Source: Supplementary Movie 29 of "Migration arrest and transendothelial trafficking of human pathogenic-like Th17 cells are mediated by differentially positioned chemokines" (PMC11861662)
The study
The authors sort subgroups of human blood CD4+ T cells by their chemokine receptors CCR6 and CCR2, perfuse them over cultured endothelial monolayers in flow chambers, and test what individual chemokine receptors do in the T cells' interactions with the endothelium.

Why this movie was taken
It is the control, without drug, for a test of the CCR2 antagonist BMS22. The T cells are CCR6-high CCR2+ cells from a healthy donor; the monolayer is human dermal microvascular endothelial cells (HDMECs), used to check findings from umbilical vein cells. HDMECs in this part of the study were cytokine-activated (TNF-α and IFN-γ for staining; the exact treatment for this movie is not stated). Single panel, transmitted light (DIC, 20× objective), greyscale, no fluorescent marker. By the general protocol, shear stress is 0.75 dyne/cm² for the first 4 min, then 3 dyne/cm² for 16 min. The printed clock runs from 0 to about 20 min; 99 frames, roughly 12 s apart on average. Scale bar 50 µm.

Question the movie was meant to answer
How do these T cells behave on the endothelial monolayer under flow when CCR2 is not blocked?

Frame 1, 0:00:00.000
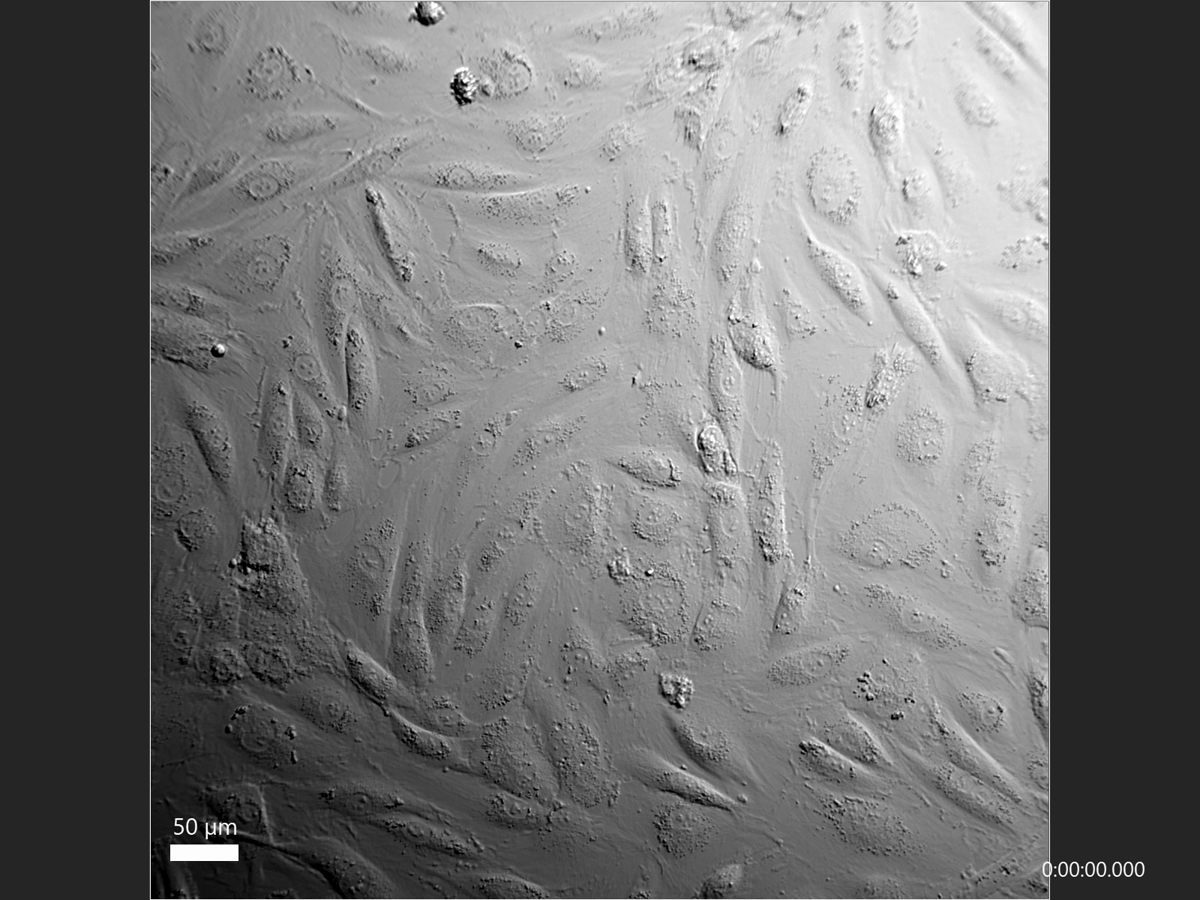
The endothelium is still essentially alone: a living vessel-lining sheet waiting for T cells. The dermal microvascular cells form a nearly continuous monolayer, flat enough in DIC that nuclei with nucleoli and perinuclear granules stand out while most borders are hard to trace. Many cells are spindle-shaped and lie in locally aligned swirls with no single shared axis, so flow has not oriented them. Elongation fits TNF-α/IFN-γ activation, but one frame cannot establish it. A few rounded, lumpy bodies are probably dying cells or debris. I see no clear population of attached T cells; an isolated small refractile sphere near T-cell size could be one, or debris.

In other work, activated endothelium captures flowing T cells through selectins and VCAM-1. Chemokines held on its surface then signal through T-cell receptors to activate integrins, which bind ICAM-1 and VCAM-1. The cells arrest, flatten, polarise, crawl, and some squeeze beneath the endothelium. Different chemokine receptors may serve different steps.

Here CCR6-high CCR2+ cells arrive with CCR2 unblocked, giving the baseline for BMS22. Low shear should favour capture; the later fourfold increase will test attachment. In DIC, bright, rounded cells would be on top, while flat, dark ones would suggest transmigration.

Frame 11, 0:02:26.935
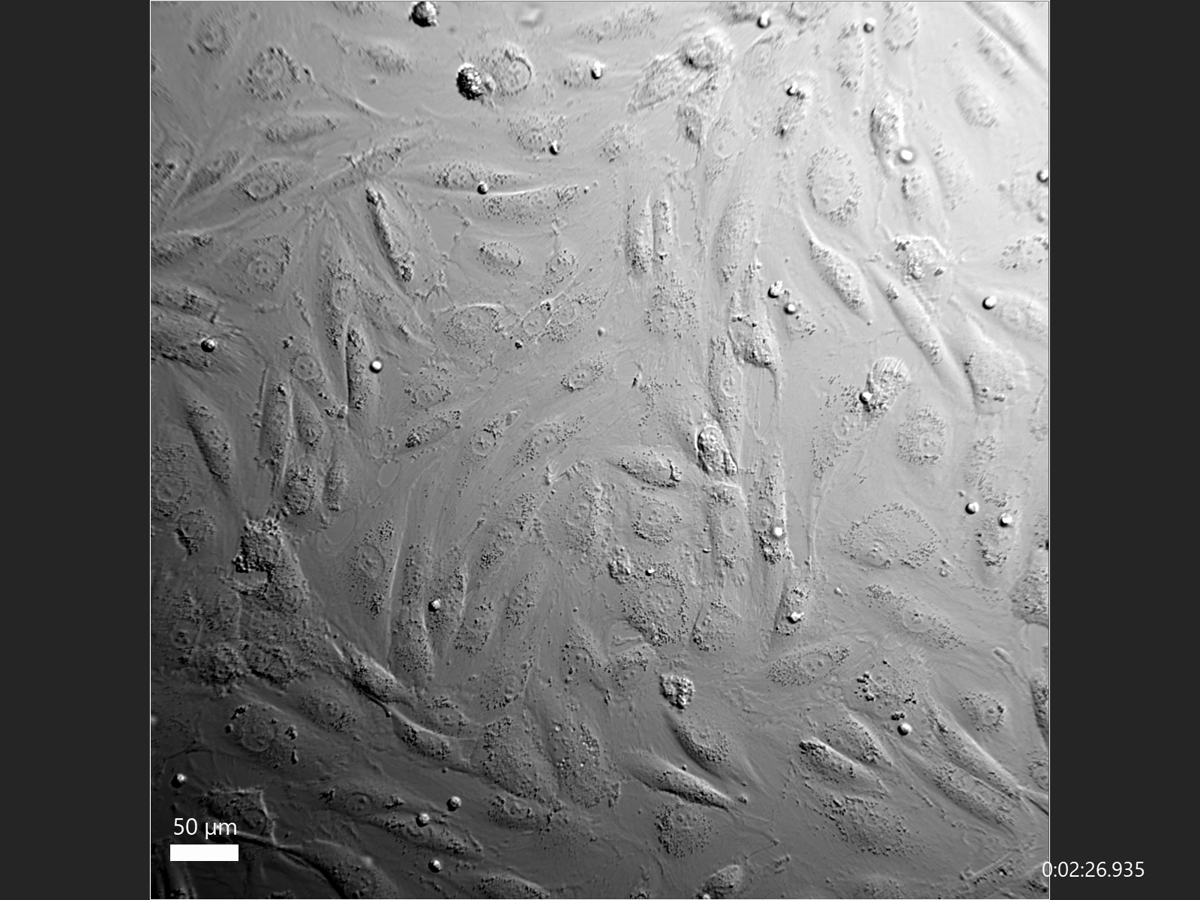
The CCR6-high CCR2+ T cells have reached the endothelium, which has begun capturing them from flow. First arrivals appear within about 30–45 s, and roughly two dozen small, round, refractile cells are now in view, on or just above the monolayer. Some have already arrested: three from the first minute hold nearly the same positions until now, and one right of centre has stayed within about 10 µm since 1:57, while the partner beside it is gone at 2:12 and another sits there at 2:27. Others are gone by the next frame, and a few hazy ones are probably still drifting above the sheet. The frame spacing is too coarse to separate rolling from brief tethering.

The low starting shear given in the protocol would favour capture. Firm arrest probably reflects chemokine-triggered integrin binding, but the receptor responsible cannot be read here. None has clearly flattened, polarised or turned dark, so I see no crawling or transmigration yet.

The small sphere present at time zero persists with only a slight shift and resembles the newcomers, so it was probably an early T cell.

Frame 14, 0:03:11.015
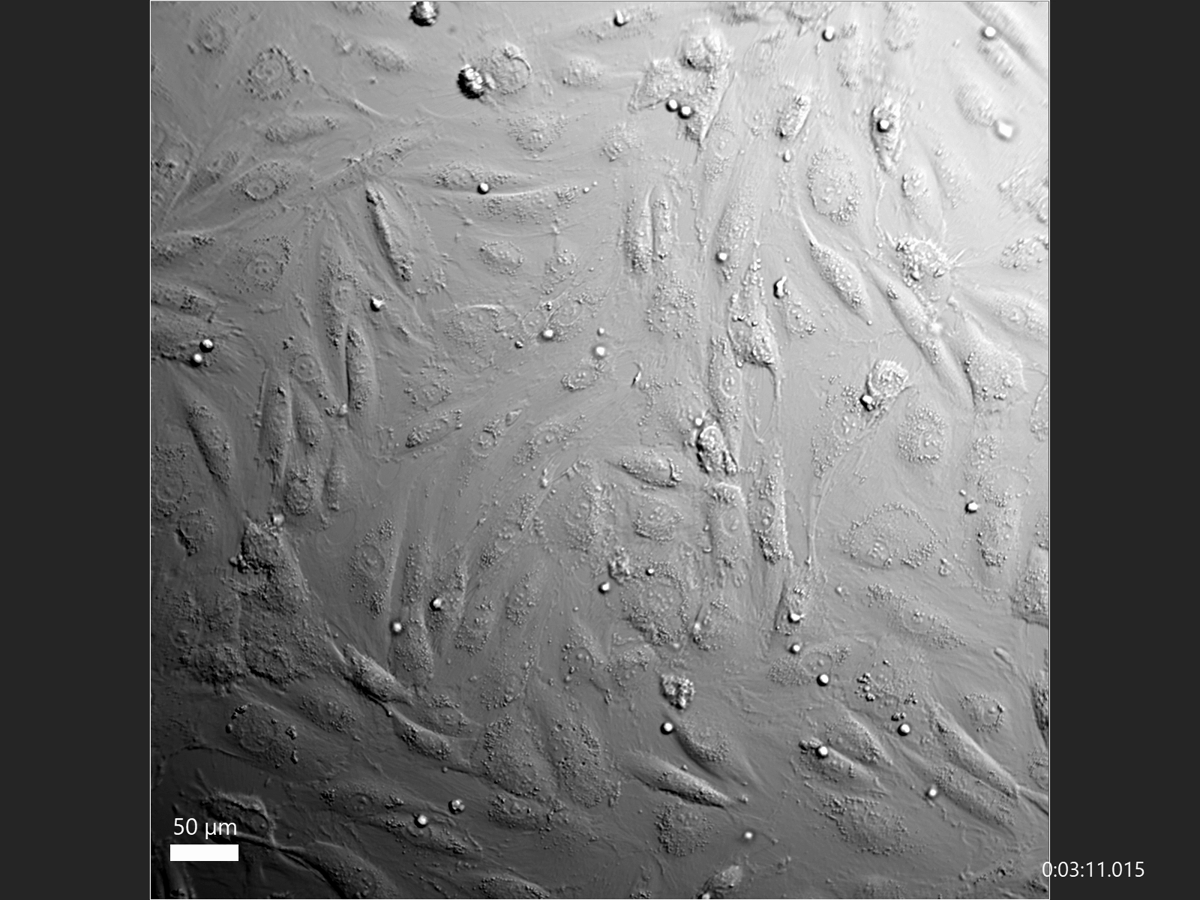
The T cells are still being sampled at low shear: most contacts with the endothelium are brief, and a minority become firm arrest. The number in view rises from roughly two dozen at 2:27 to about thirty, yet many of the cells seen at 2:27 have gone and others have taken new places. About ten hold essentially the same positions throughout, and another has stayed on one spindle-shaped endothelial cell since 2:42. That selectivity would fit local differences in displayed chemokine or adhesion molecules, or in how readily each T cell activates its integrins, but the movie cannot separate these.

The pair near the centre split in fate: one partner was gone by 2:42, while the other stayed and became angular and slightly elongated. This is probably the first spreading or polarisation, which in other T cells follows integrin engagement and actin remodelling. It has not clearly crawled. I see no convincing transmigration; a slight focus shift also altered granule contrast, so brightness alone is unreliable here.

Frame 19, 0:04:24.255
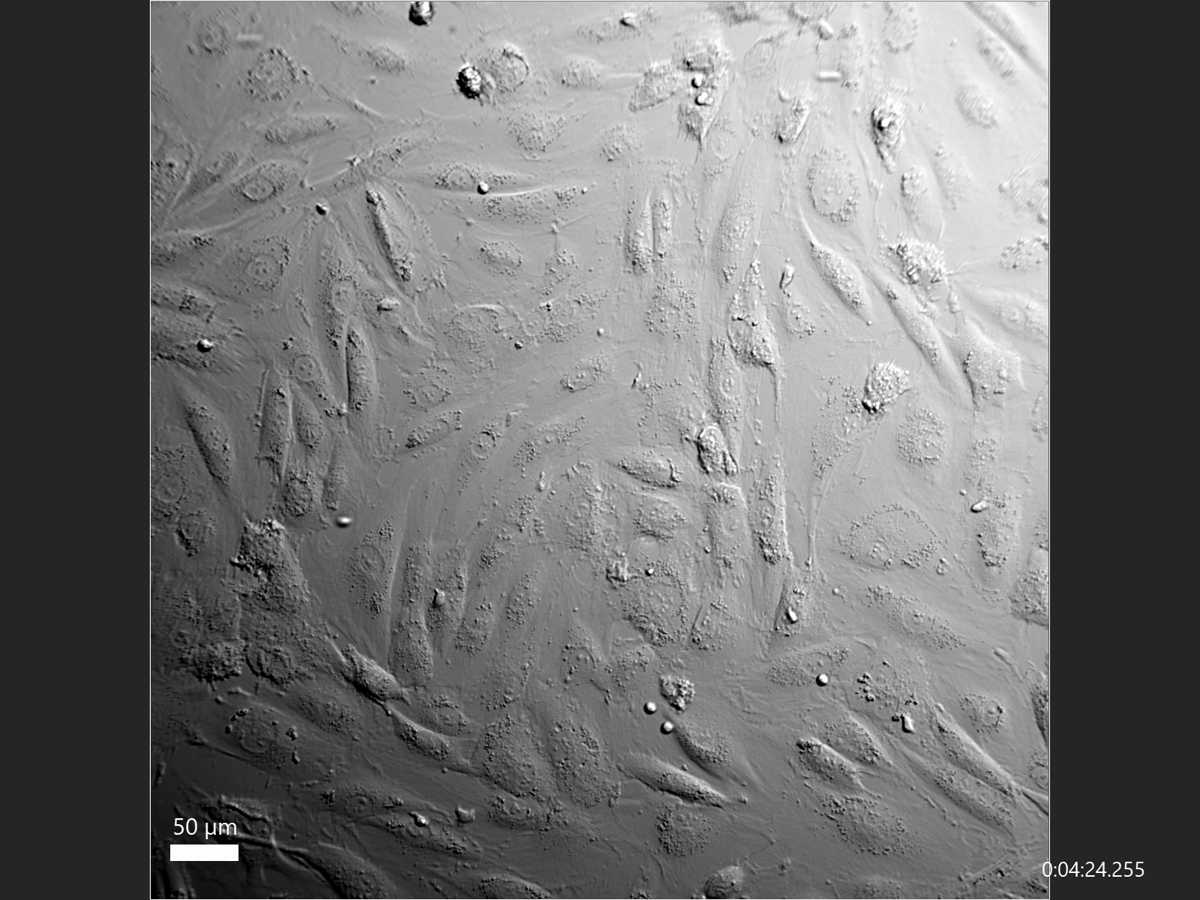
Shear now appears to separate T cells that have arrested firmly from those only touching the endothelium. By 4:09 free T cells smear into short streaks within one exposure, where earlier they looked round: they are moving much faster, matching the programmed rise to 3 dyne/cm² at about 4 min. Round cells were already thinning out by 3:40–3:55, so this is not all shear-driven detachment; fewer new captures or less cell supply may contribute.

Many long-held T cells stay, including one on a spindle-shaped endothelial cell near the upper left, so their bonds withstand the initial increase. Several others have changed from spheres to flatter, elongated forms, some before the flow step, which suggests active spreading and polarisation, probably integrin-anchored actin remodelling. The angular cell near the centre has shifted gradually by roughly 10 µm, mainly across the streak axis, which favours crawling over drag. A few new arrests still occur. Lower relief in the flattened cells fits spreading on top; none convincingly lies beneath the endothelium.

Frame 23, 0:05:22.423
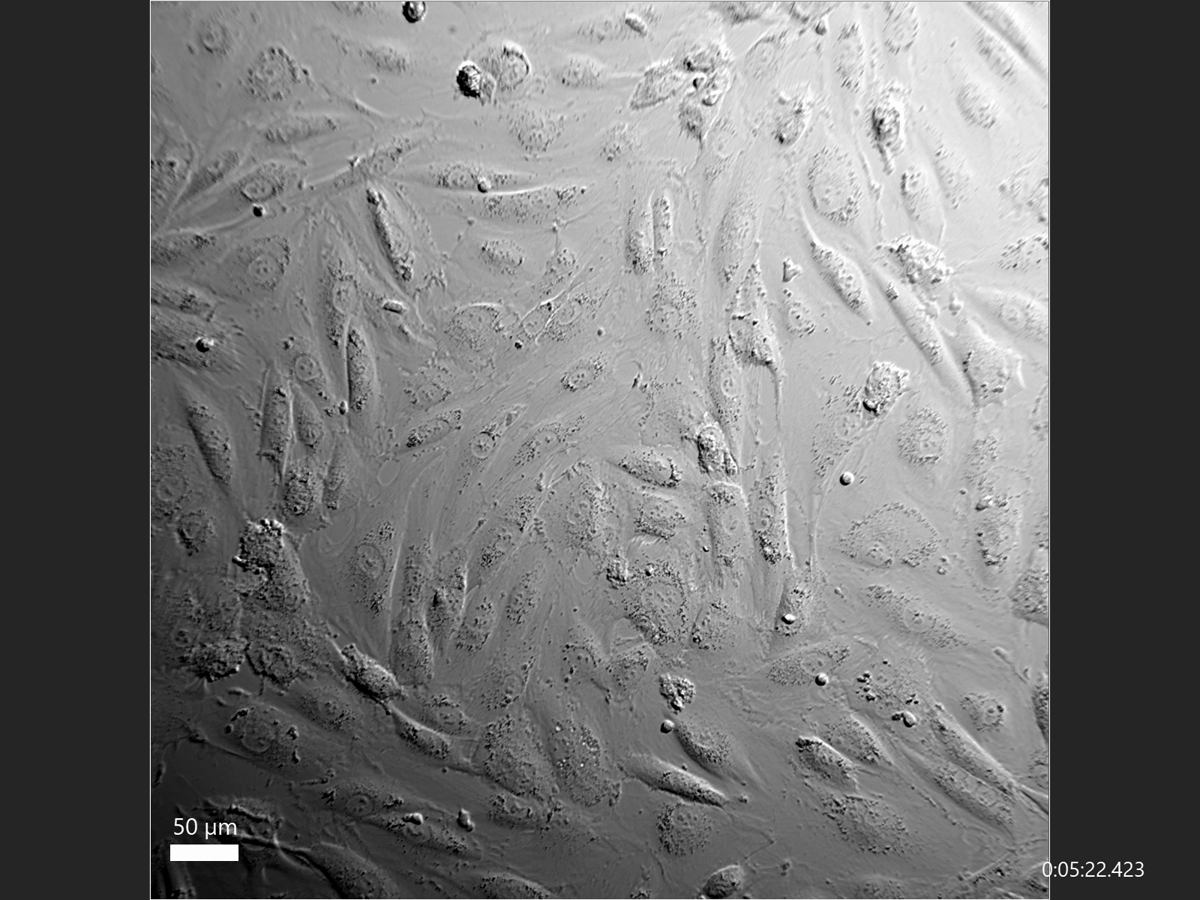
The firmly arrested T cells are resisting the higher shear, while a few others still roll along the endothelium, all in the same direction. Near the upper left, one round T cell moves about 45 µm leftward in 58 s, in uneven steps along the axis of the earlier flow streaks. Another in the lower centre covers about 90 µm leftward between 4:24 and 4:53. Both are faster than T cells usually crawl and neither elongates, so rolling or repeated weak tethering is the better reading. A round cell to the right of centre first appears at 5:08; a similar one lies about 120 µm further along the same axis at 5:22, probably the same cell, moving at roughly 8 µm/s. The shared direction is presumably downstream.

The angular T cell right of centre stays put but remodels from a narrow wedge into a lobed triangle, consistent with actin-driven protrusion on integrin anchors. Some arrested cells remain round, so arrest does not promptly lead to spreading. An elongated cell farther right looks flatter over granular endothelium, but focus changes across the field after 4:24, so this is not evidence of entry beneath the sheet.

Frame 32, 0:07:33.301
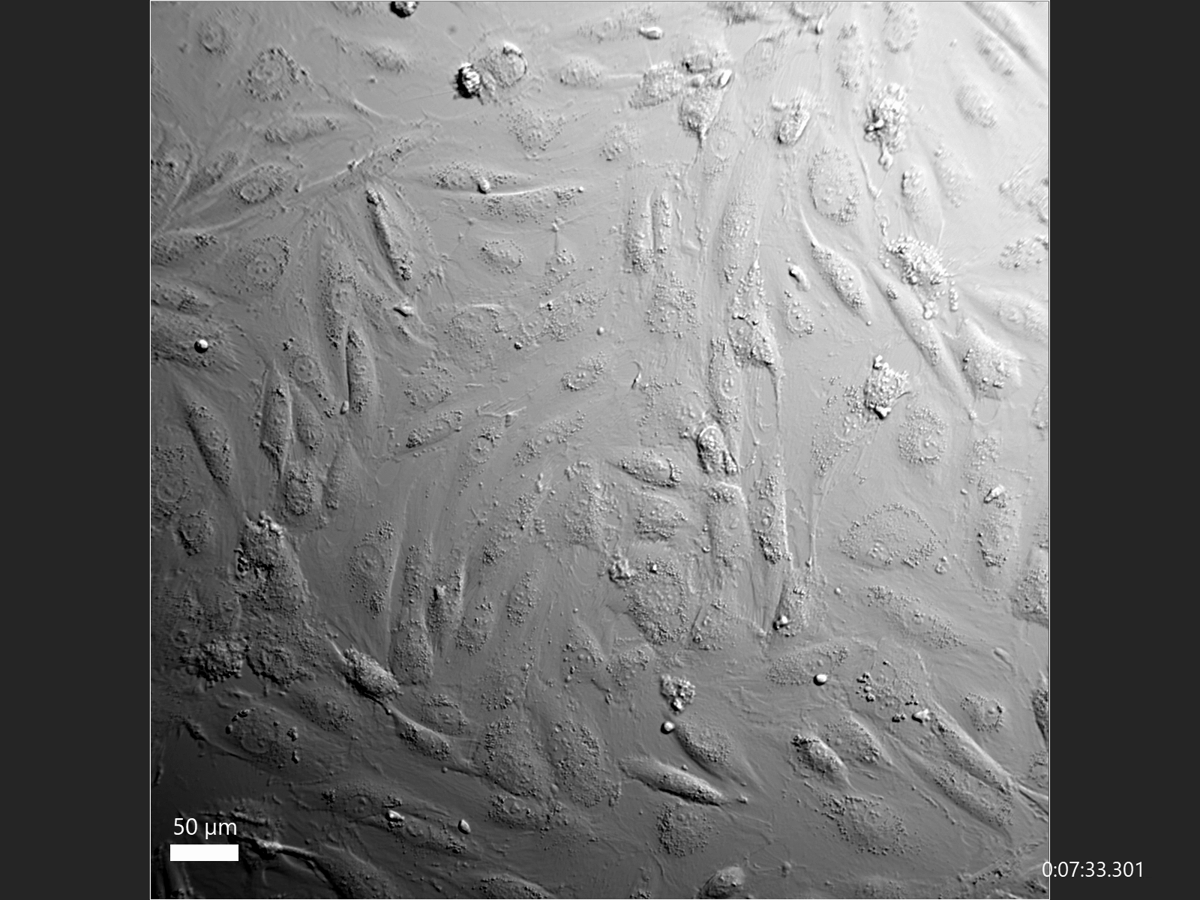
The T cells now fall into several states: a few still roll, most that have arrested stay and remodel, and two may be starting to enter the endothelium. The slow upper-left cell stays round, covers about 60 µm over the next 58 s and is gone by 6:49, having reached the edge of the field. The fast cell is seen again at 5:37 and 5:51, each time about 105 µm farther on; this steady 7 µm/s supports rolling on short-lived bonds over crawling. Both move leftward, presumably downstream.

Among arrested cells, the angular one goes from triangle to notched V to a slim, bent body, almost without moving, so protrusion and retraction continue on persistent anchors, probably integrins. An elongated cell left of centre reshapes and edges roughly 8 µm rightward, against that drift, which favours active crawling. The elongated cell farther right regains relief and creeps up and rightward too. Other cells stay round and fixed.

Near the top, one T cell on a granular endothelial cell and another farther right lose height in place between 6:49 and 7:33, when focus is steady. This is how the start of transmigration would look, but neither has yet gone.

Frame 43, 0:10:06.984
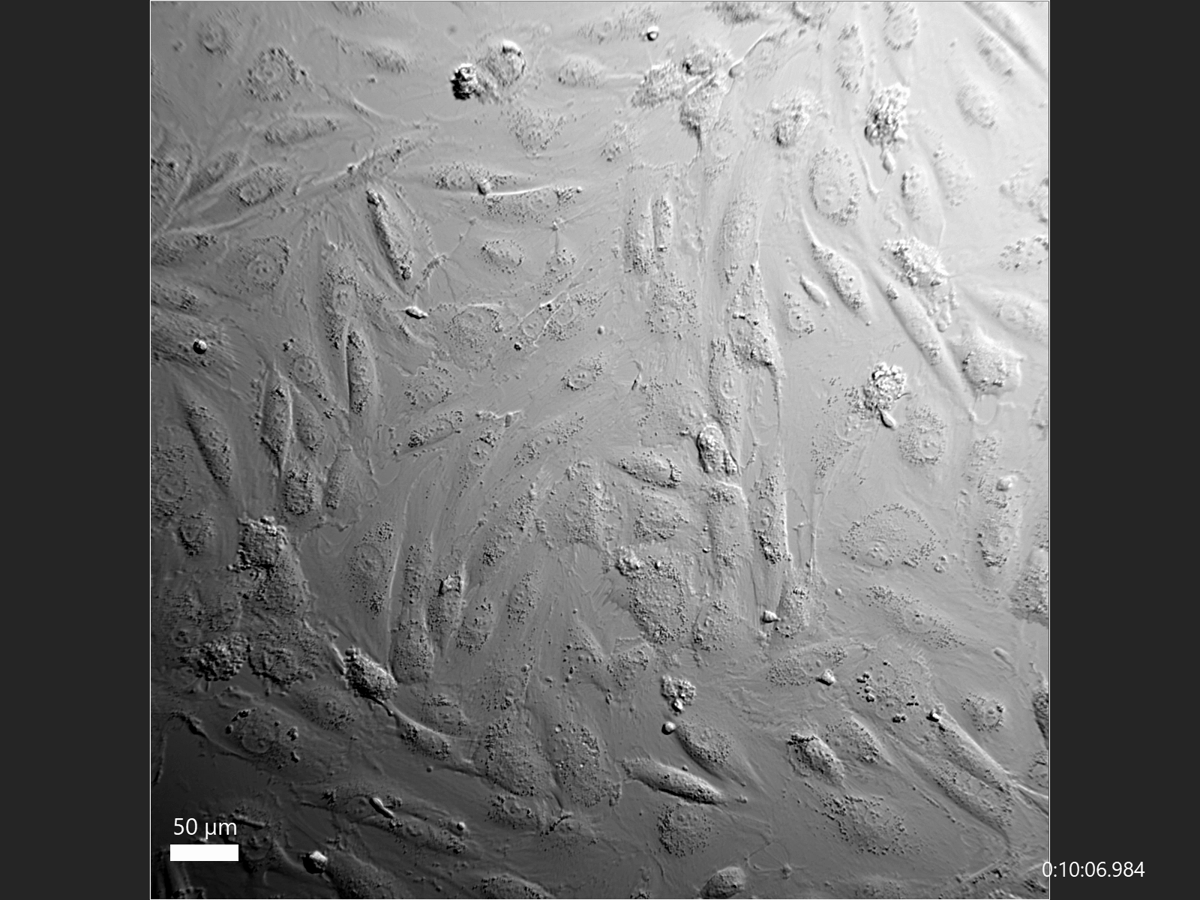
Some arrested T cells are now probably passing beneath the endothelium, while others crawl over it, under flow presumably still at 3 dyne/cm². Left of centre near the bottom, an elongated T cell shrinks between 7:33 and 8:29 to a small bright bead, and a thin, flat crescent appears beside it. A cell partly under the sheet would look like this, with its remaining upper part still bright; in the same laboratory protocol, stepwise darkening in DIC is scored as transmigration (PMC5869018). The two T cells near the top that were losing height also fade, one by about 9:11 and the other by about 10:06. Most of this precedes a focus change between 9:11 and 9:53, and a fixed round T cell stays equally bright.

The slim cell right of centre becomes a broader, flatter spindle and advances roughly 10 µm, partly rightward. A cell on granular endothelium near the lower right moves a similar distance rightward. Both go against the rolling direction, so actin protrusion on integrin footholds is likely; which chemokine receptor guides it cannot be read here.

Polarisation is staggered: one lower-right cell stays round until about 8:30, then turns pointed. A bright body near the lower left, first seen at 8:02, may be a late arrest.

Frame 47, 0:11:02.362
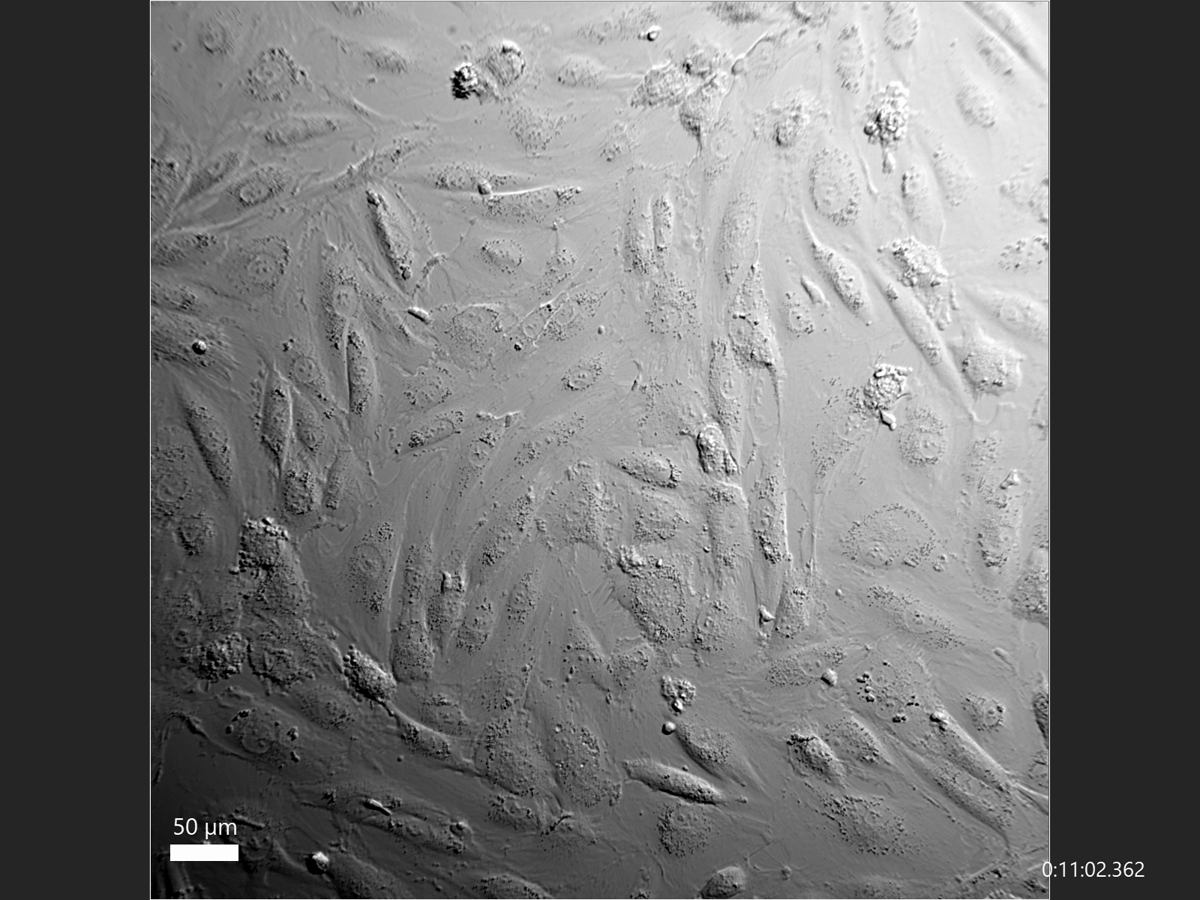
The arrested T cells are mostly remodelling in place, with no clear new arrests or rolling, while one continues what is probably its passage beneath the endothelium. In the cell left of centre near the bottom, a small bright cap persists while a thin, flat rim spreads out around it. Focus is now steady, so this fits a cell body flowing under the sheet through a narrow opening.

The spindle right of centre holds its position but goes from a smooth, broad outline to a slimmer, jagged one, as if its actin-driven edges are retracting and re-extending around persistent adhesions. Its earlier advance has paused, so crawling appears to be stop-and-go.

The cell near the right edge is rounded at first, stretches obliquely by about 10:48, then becomes smaller and angular, shifting only about 5 µm. Its relief returns along the way, so it is still on top. The teardrop T cell on a lumpy body at the right narrows by 10:35, then shortens into a lobed form while staying attached.

Several others remain round and fixed, so arrest alone does not commit a cell to crossing. These shape cycles do not show what CCR2 contributes.

